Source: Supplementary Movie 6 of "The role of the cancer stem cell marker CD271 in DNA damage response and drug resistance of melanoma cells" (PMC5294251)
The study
The authors compare drug-sensitive human melanoma cells with lines selected for drug resistance, and raise or lower the surface receptor CD271 (NGFR), to test its role in DNA repair, drug response and migration.

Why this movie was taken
It belongs to a scratch-wound assay of resistant MeWo melanoma cells, with parental MeWo as the comparison. Movies 5 and 6 are cited together for the vindesine- and fotemustine-resistant lines; the order of citation suggests fotemustine-resistant here, but the caption does not say. About 30,000 cells were seeded per well 24 h before a pin tool scratched the dense layer. Single panel, IncuCyte, 10x, imaged about every 2 h; printed clock from day 0, 0:00 to day 2, 1:00. Scale bar 300 µm. Software overlay, as explained for a similar figure: yellow is wound area, blue is the migration front. The paper does not explain the green tint at the image edges.

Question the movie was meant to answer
Do these cells move into the scratch over two days, and if so, how and how far?

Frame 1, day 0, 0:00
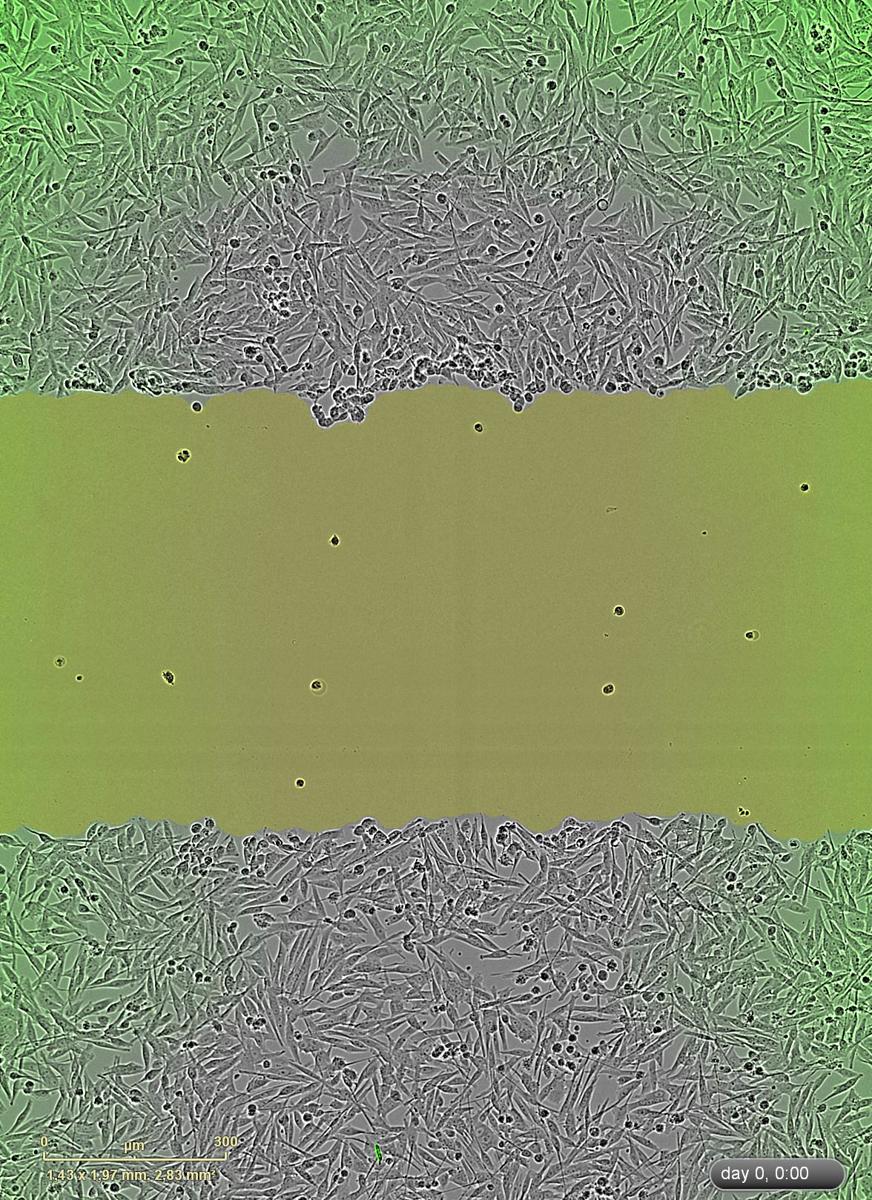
Melanoma cells come from melanocytes, a neural-crest lineage, and here they grow as a crowded sheet of spindle-shaped cells with bare gaps between many of them. That loose packing suggests they would enter a wound more as individuals than as a tightly joined epithelial sheet. In migrating cells generally, a free edge lets actin-driven protrusions extend, new integrin adhesions grip the substrate, and actomyosin pull the rear forward. Division can also push cells into the space, so closure over two days need not be migration alone. The assay asks how well drug-resistant MeWo cells do this; CD271 is part of the study's rationale, but nothing here reports its level.

At this moment the wound is fresh and migration has not visibly begun. The pin has cleared a strip roughly 700 µm wide, many cell lengths across, between two fairly straight margins. Rounded cells crowd and clump along both margins, most densely on the upper one, probably torn loose or retracted by the pin, while spread spindle cells lie just behind them. A few isolated round cells sit in the gap, probably displaced or dying rather than invaders, since none is spread. Round cells within the sheet could be dividing, dying or loosely attached; one frame cannot separate these.

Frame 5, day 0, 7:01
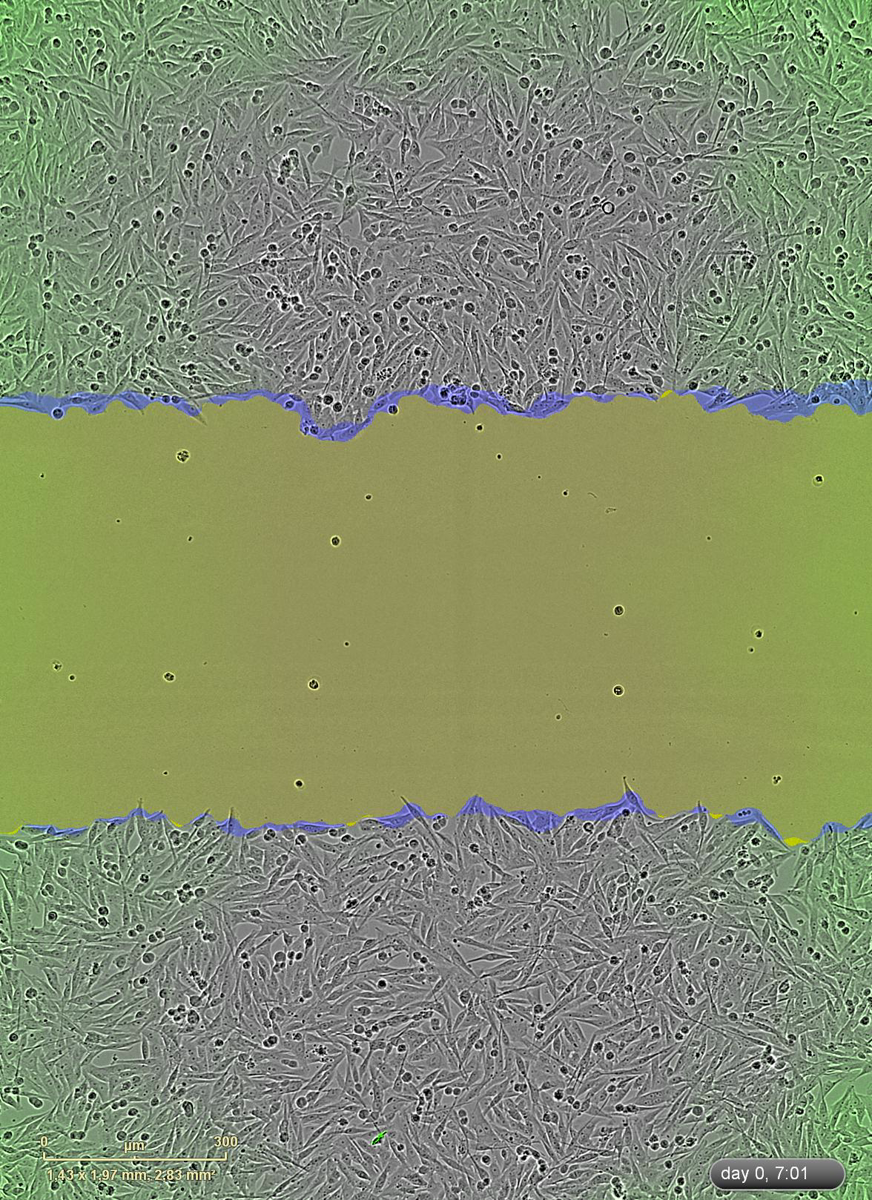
The melanoma cells spend these seven hours mainly recovering and re-spreading, and only start to enter the wound. The lower margin merely holds still in the first hour: its apparent slip back is a field shift of about 5 µm that the gap cells share. The rounded clumps along both margins thin out as flattened cells replace them, so some were probably intact cells regaining adhesion, though others may have floated off.

Edge cells now push out low lobes on the upper margin and pointed tips on the lower one. The upper front gains about 28 µm on average and the lower about 15 µm, roughly a cell length or less, which protrusion and spreading alone could explain. No cell has broken away, so the individual-entry prediction is not yet supported.

Behind the edge, cells flatten and fill many bare gaps, while scattered round cells become more common; some sit in pairs, which could mean division. A round cell lying just off the upper margin spreads by 3:02 and becomes part of the edge, so at least one displaced cell was alive. The round cells farther out never spread, consistent with dead or dying cells.

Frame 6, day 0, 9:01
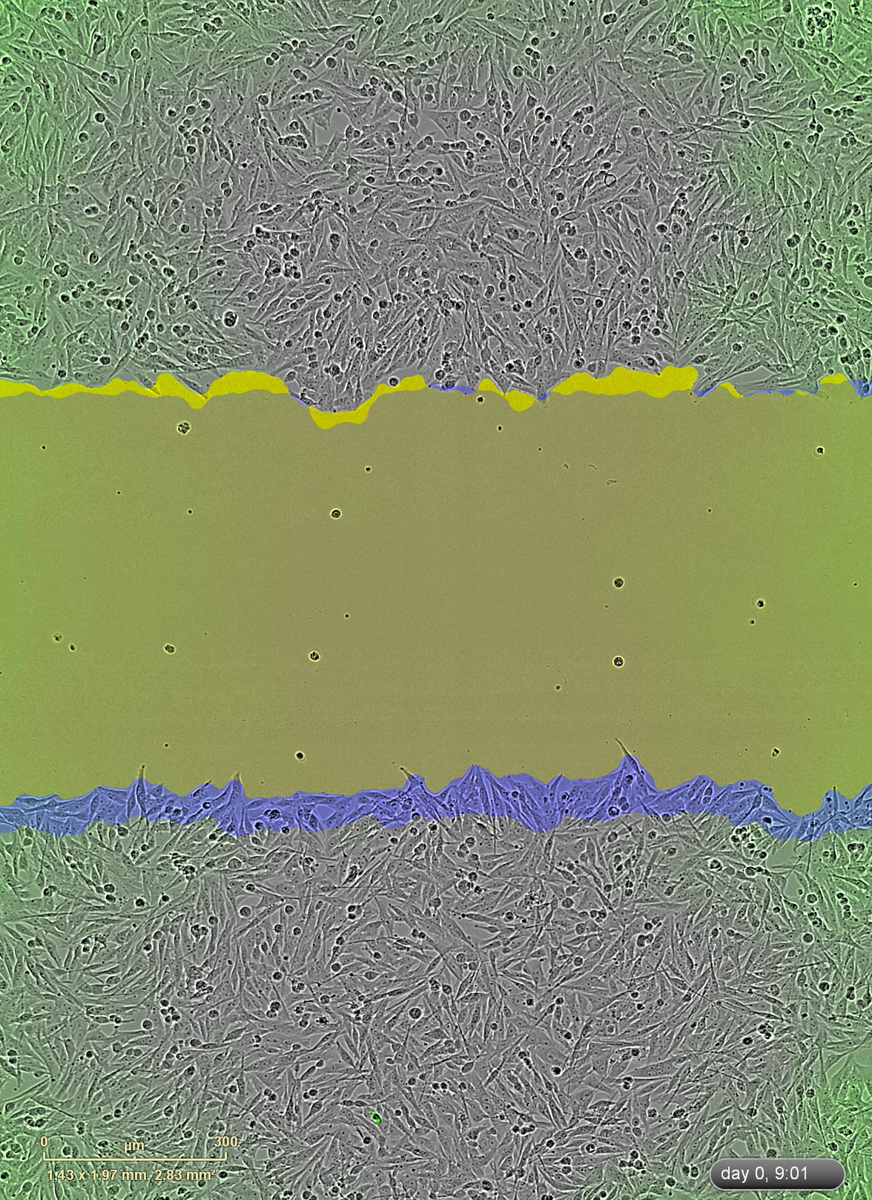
The melanoma cells advance only slightly in these two hours, with both margins still in the protruding and spreading phase. The apparent retreat above and surge below are not biological: the stationary round cells in the gap shift by the same roughly 45 µm, so the whole field has moved beneath a fixed overlay. Corrected for this, most of either front gains about 0–12 µm, within what edge-cell spreading could give.

The clearest activity is at the lower margin, where one pointed cell lengthens its thin leading process by about 20 µm while its body stays in the sheet. That suggests actin-driven extension ahead of firm adhesion and rear retraction. Other tips largely hold their place, so protrusion is uneven from cell to cell. No cell has detached into the wound, and the round cells there remain unspread.

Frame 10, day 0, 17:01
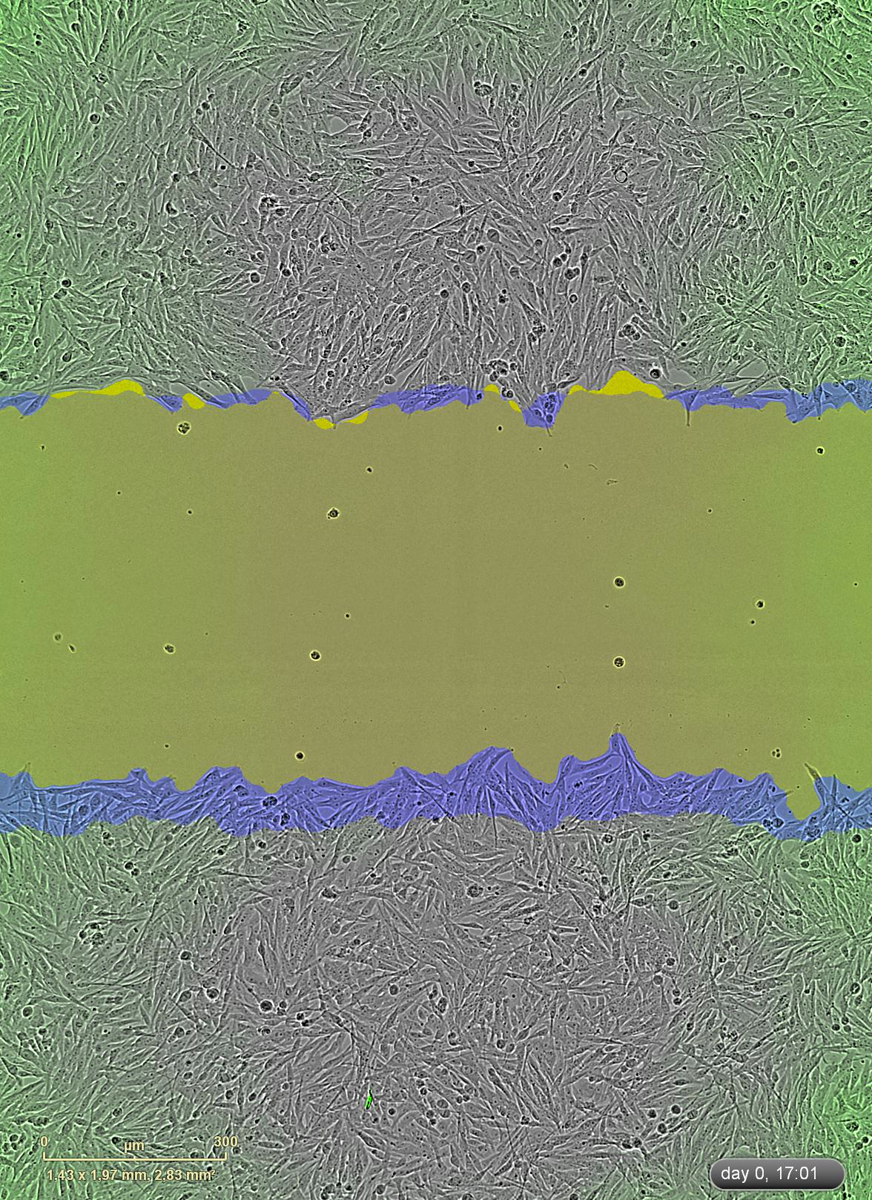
The melanoma cells now move beyond spreading to slow, uneven advance, with cell bodies following their protrusions. The round cells in the gap hold position, so this is real movement. The gap narrows by roughly 40–60 µm over eight hours, only a few µm per hour per margin.

The pointed cell on the lower margin largely holds its tip in place while its body closes up behind it, then the tip moves forward again. This fits a gripped protrusion, probably integrin-anchored, with actomyosin pulling the body after it. Another thin process withdraws first, so not every extension takes hold. On the upper margin a wedge-shaped cell pushes out, and the wedge then broadens. Every advancing cell stays joined to the sheet, further weakening my individual-entry prediction.

Behind the fronts, round cells become scarcer and spindle cells pack more tightly. Respreading and completed divisions could both explain this, as could loss of round cells, so crowding may be helping push the edge.

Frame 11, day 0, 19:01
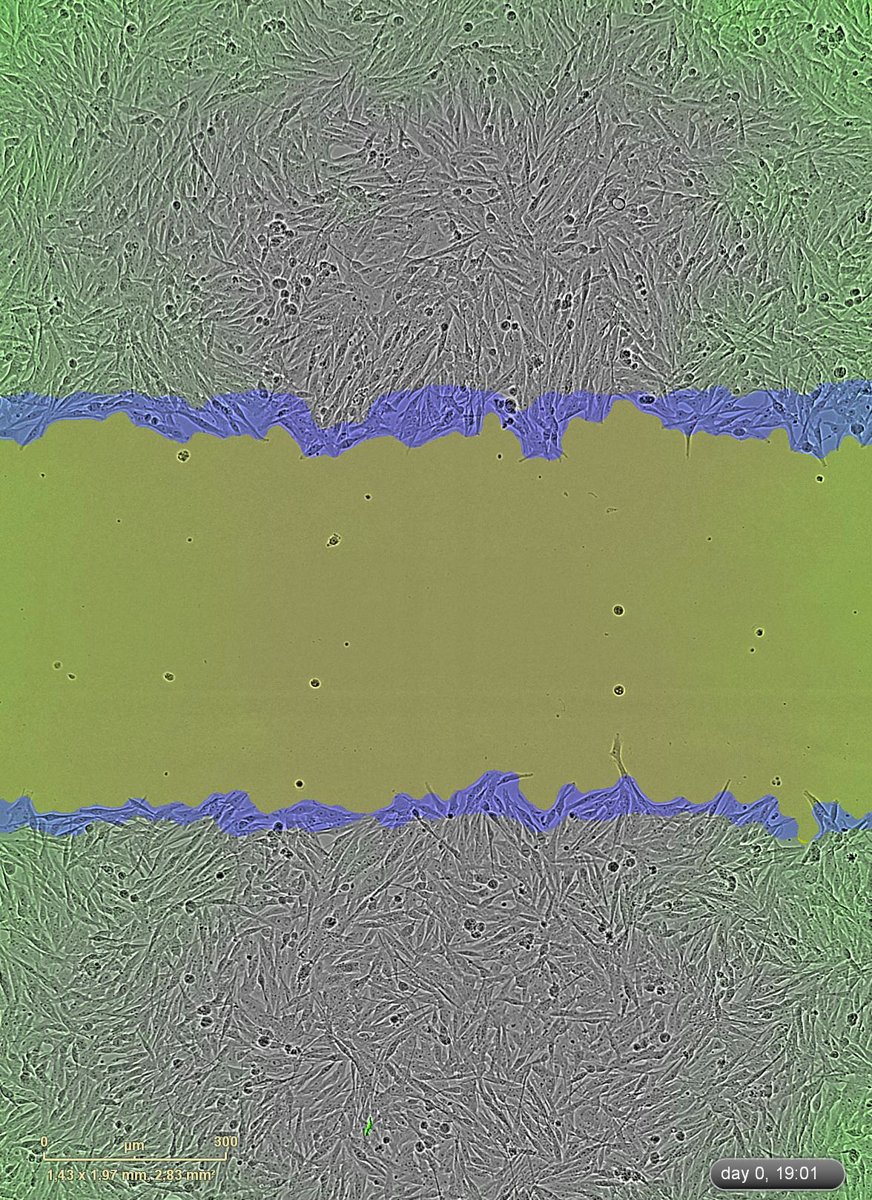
One melanoma cell at the lower margin now begins to pull out of the sheet, while both fronts otherwise advance little. This is the pointed cell followed earlier. Its tip gains about 30 µm, and its narrow body moves a similar distance into the wound, leaving only a thin trailing process joined to the cells behind. Protrusion, body movement and rear retraction are probably now running in close succession, with the rear not yet released. This partly revives my individual-entry prediction, though the cell is still attached.

Other lower-edge cells extend thin processes, one pointing along the margin, so they are probably probing without a strongly shared direction. The upper wedge sends out side tips but hardly advances. The apparent upper surge and lower retreat are field movement: the round cells in the gap shift by the same roughly 45 µm. One of those round cells, ragged since about 13:01, still has small bodies around it, probably blebbing as it dies.

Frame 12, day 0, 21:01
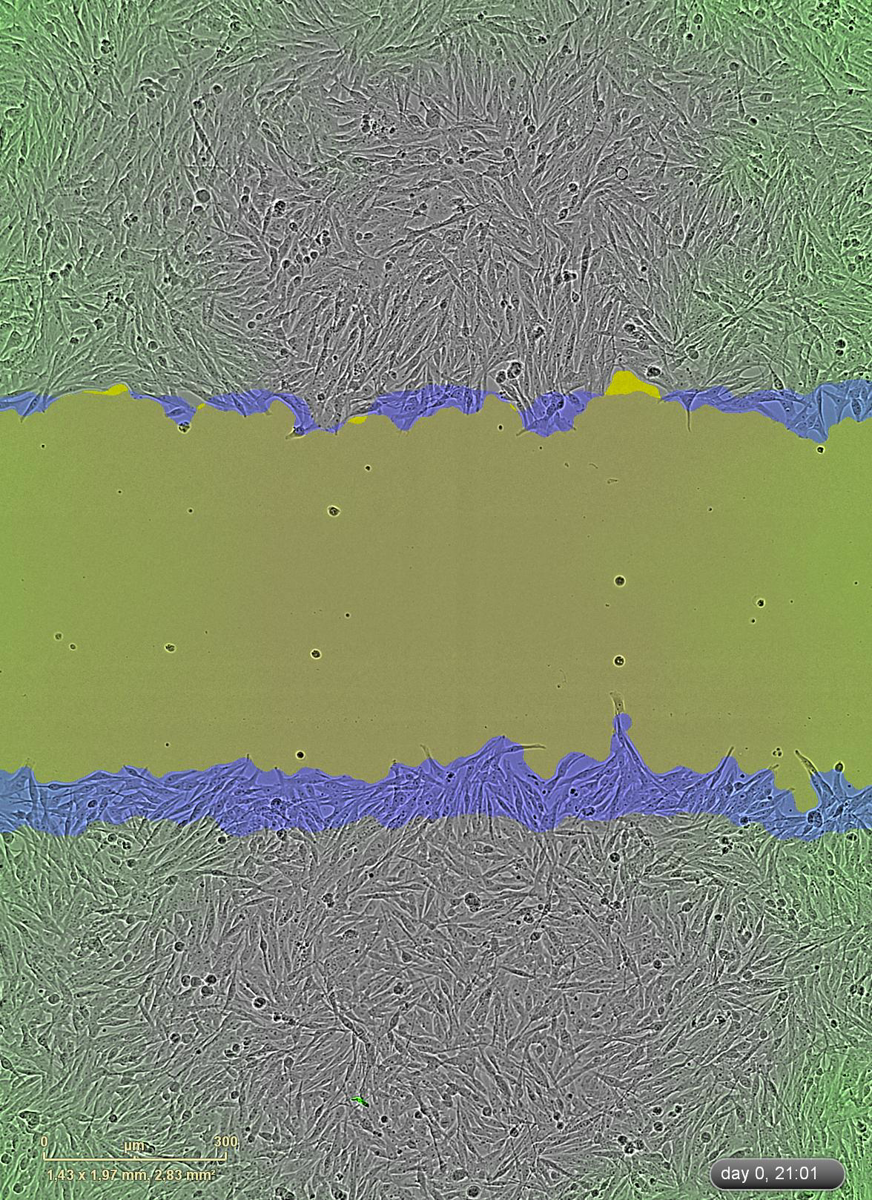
The melanoma cells keep advancing slowly, mostly through selected leaders on the lower margin. The large lower surge and upper loss are field movement, since the round cells in the gap shift by the same roughly 50 µm. Relative to those cells, most of either front gains about 0–15 µm, and the upper hollow does not fill.

The pulled-out cell moves its tip another 20 µm or so, and that tip turns from pointed to blunt, probably a broader actin-driven protrusion. Its rear still meets the sheet, where spindle cells now converge and reach up behind it. This looks more like leading a short chain than escaping alone, though contact does not prove pulling. The neighbour pointing along the margin also lengthens by about 20 µm, still sideways, so direction remains poorly shared.

The ragged round cell in the gap is smooth again without its small bodies, so my reading of it as dying is less secure.

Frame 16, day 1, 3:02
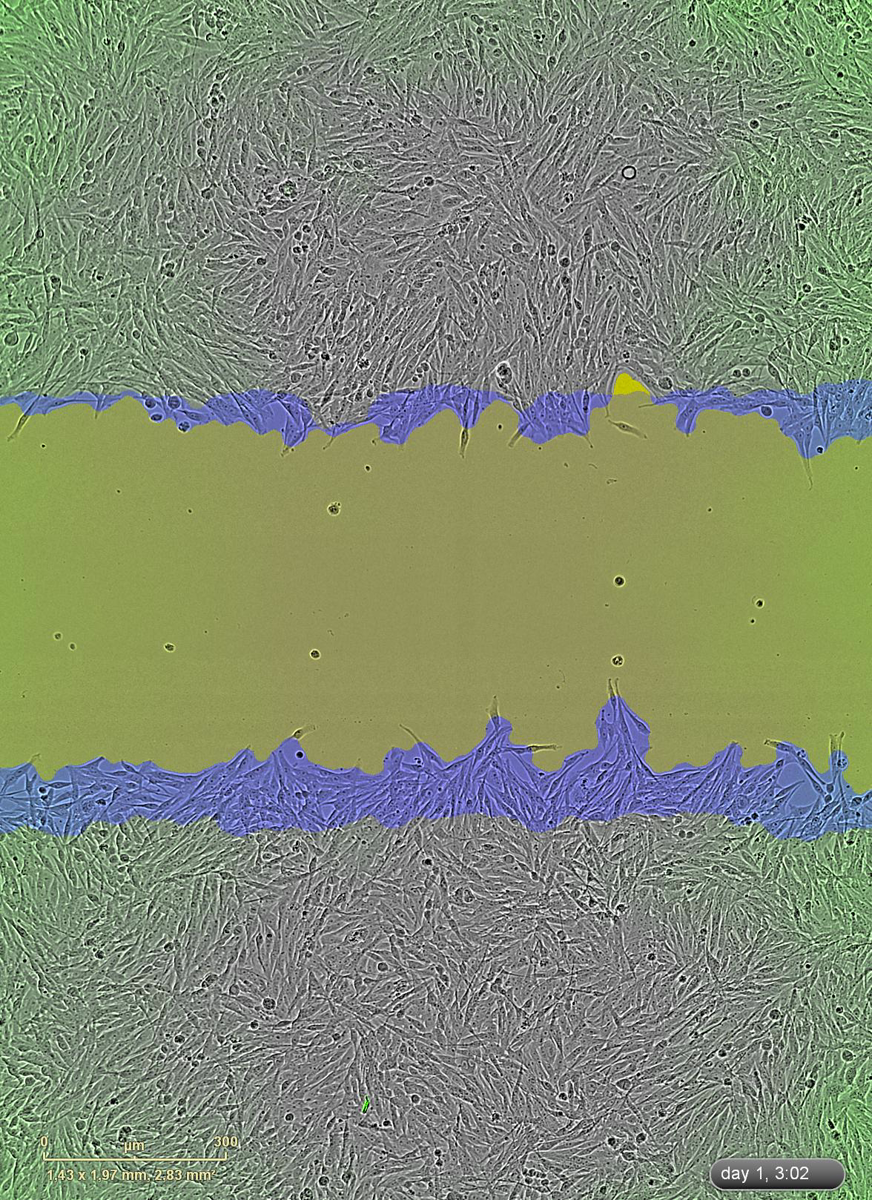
The melanoma cells now enter the wound both ways: as multicellular wedges and, for the first time, as a detached cell. The round cells in the gap hold position, so this is real movement.

The lower leader's tip gains about 20 µm early, then stalls, while spindle cells fill in behind and beside it, turning the thin chain into a broad wedge with two tips. The followers may be using the leader's path or simply being pushed by crowding. A second wedge farther along gains roughly 70 µm in six hours, so leadership is not confined to one cell.

On the upper margin, a cell first extends obliquely from the wedge, then lies free as a spread spindle beside the hollow. It has presumably released its rear contacts, which supports my individual-entry prediction, though only for this cell. Another spindle cell pushes its body out nearby. Most of the front advances far less.

The round cell that had smoothed becomes ragged again, making intermittent blebbing, and so dying, more plausible.

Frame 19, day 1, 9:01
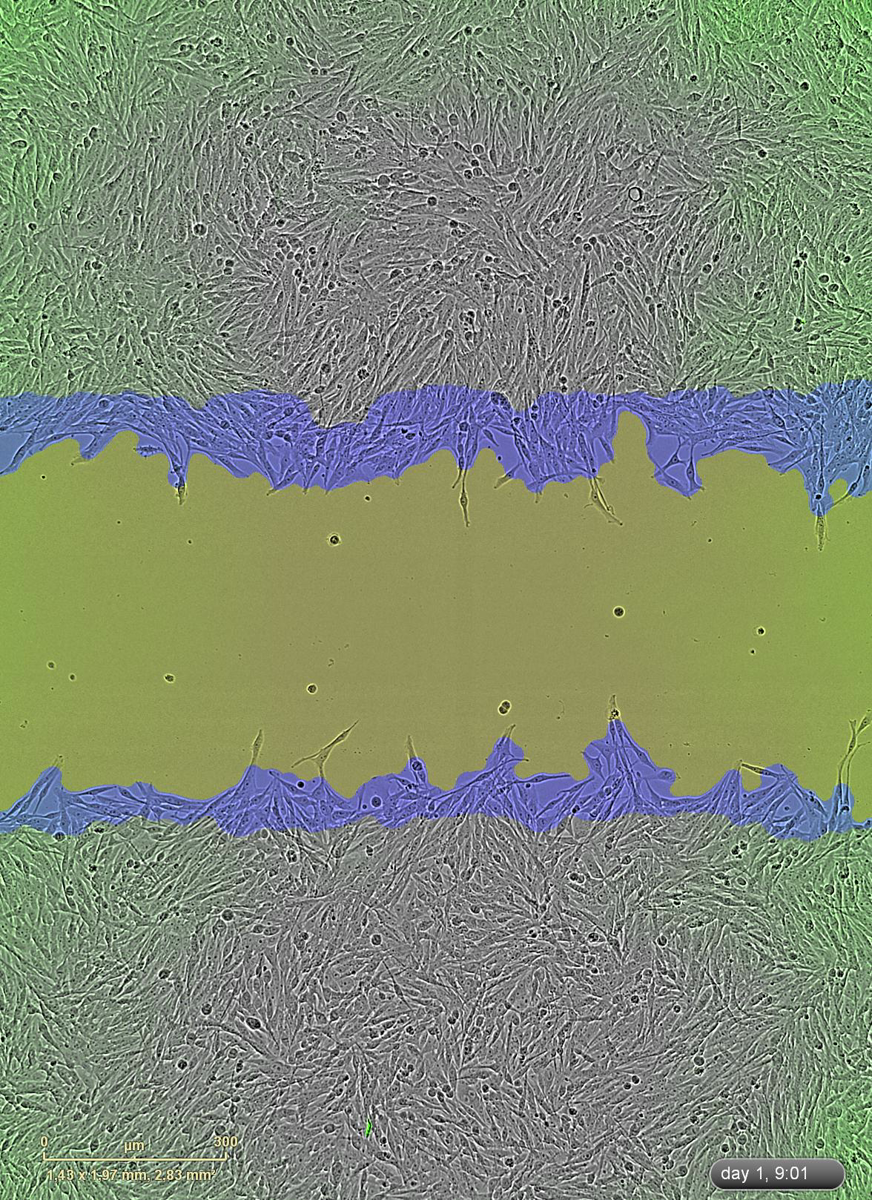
The melanoma cells keep advancing slowly, and detachment proves reversible. The round cells in the gap mostly shift together by about 50 µm, so most of the apparent upper surge and lower retreat is field movement. Relative to them, much of either front gains about 10–40 µm in six hours.

The freed upper cell branches, crosses the mouth of the hollow and probably joins the front on its far side. A lower-edge spindle also breaks free, but by the end its rear meets a process from the sheet. Individual entry is therefore real but brief in both cases. Another upper cell moves its body about 50 µm, mostly in the first four hours, while a thin trailing process tethers it.

Where the second lower wedge's elongated tip cell lay, a round doublet now sits just clear of the sheet; the cell has probably rounded and divided, though death or a drifting cell is possible. Round cells also look commoner in the upper sheet, so division may be contributing. A different gap cell, smooth until now, sheds a pale bleb, probably as it dies. The first wedge's leader reaches it, and it then moves about 40 µm toward the sheet along that leader's tip, perhaps dragged by contact.

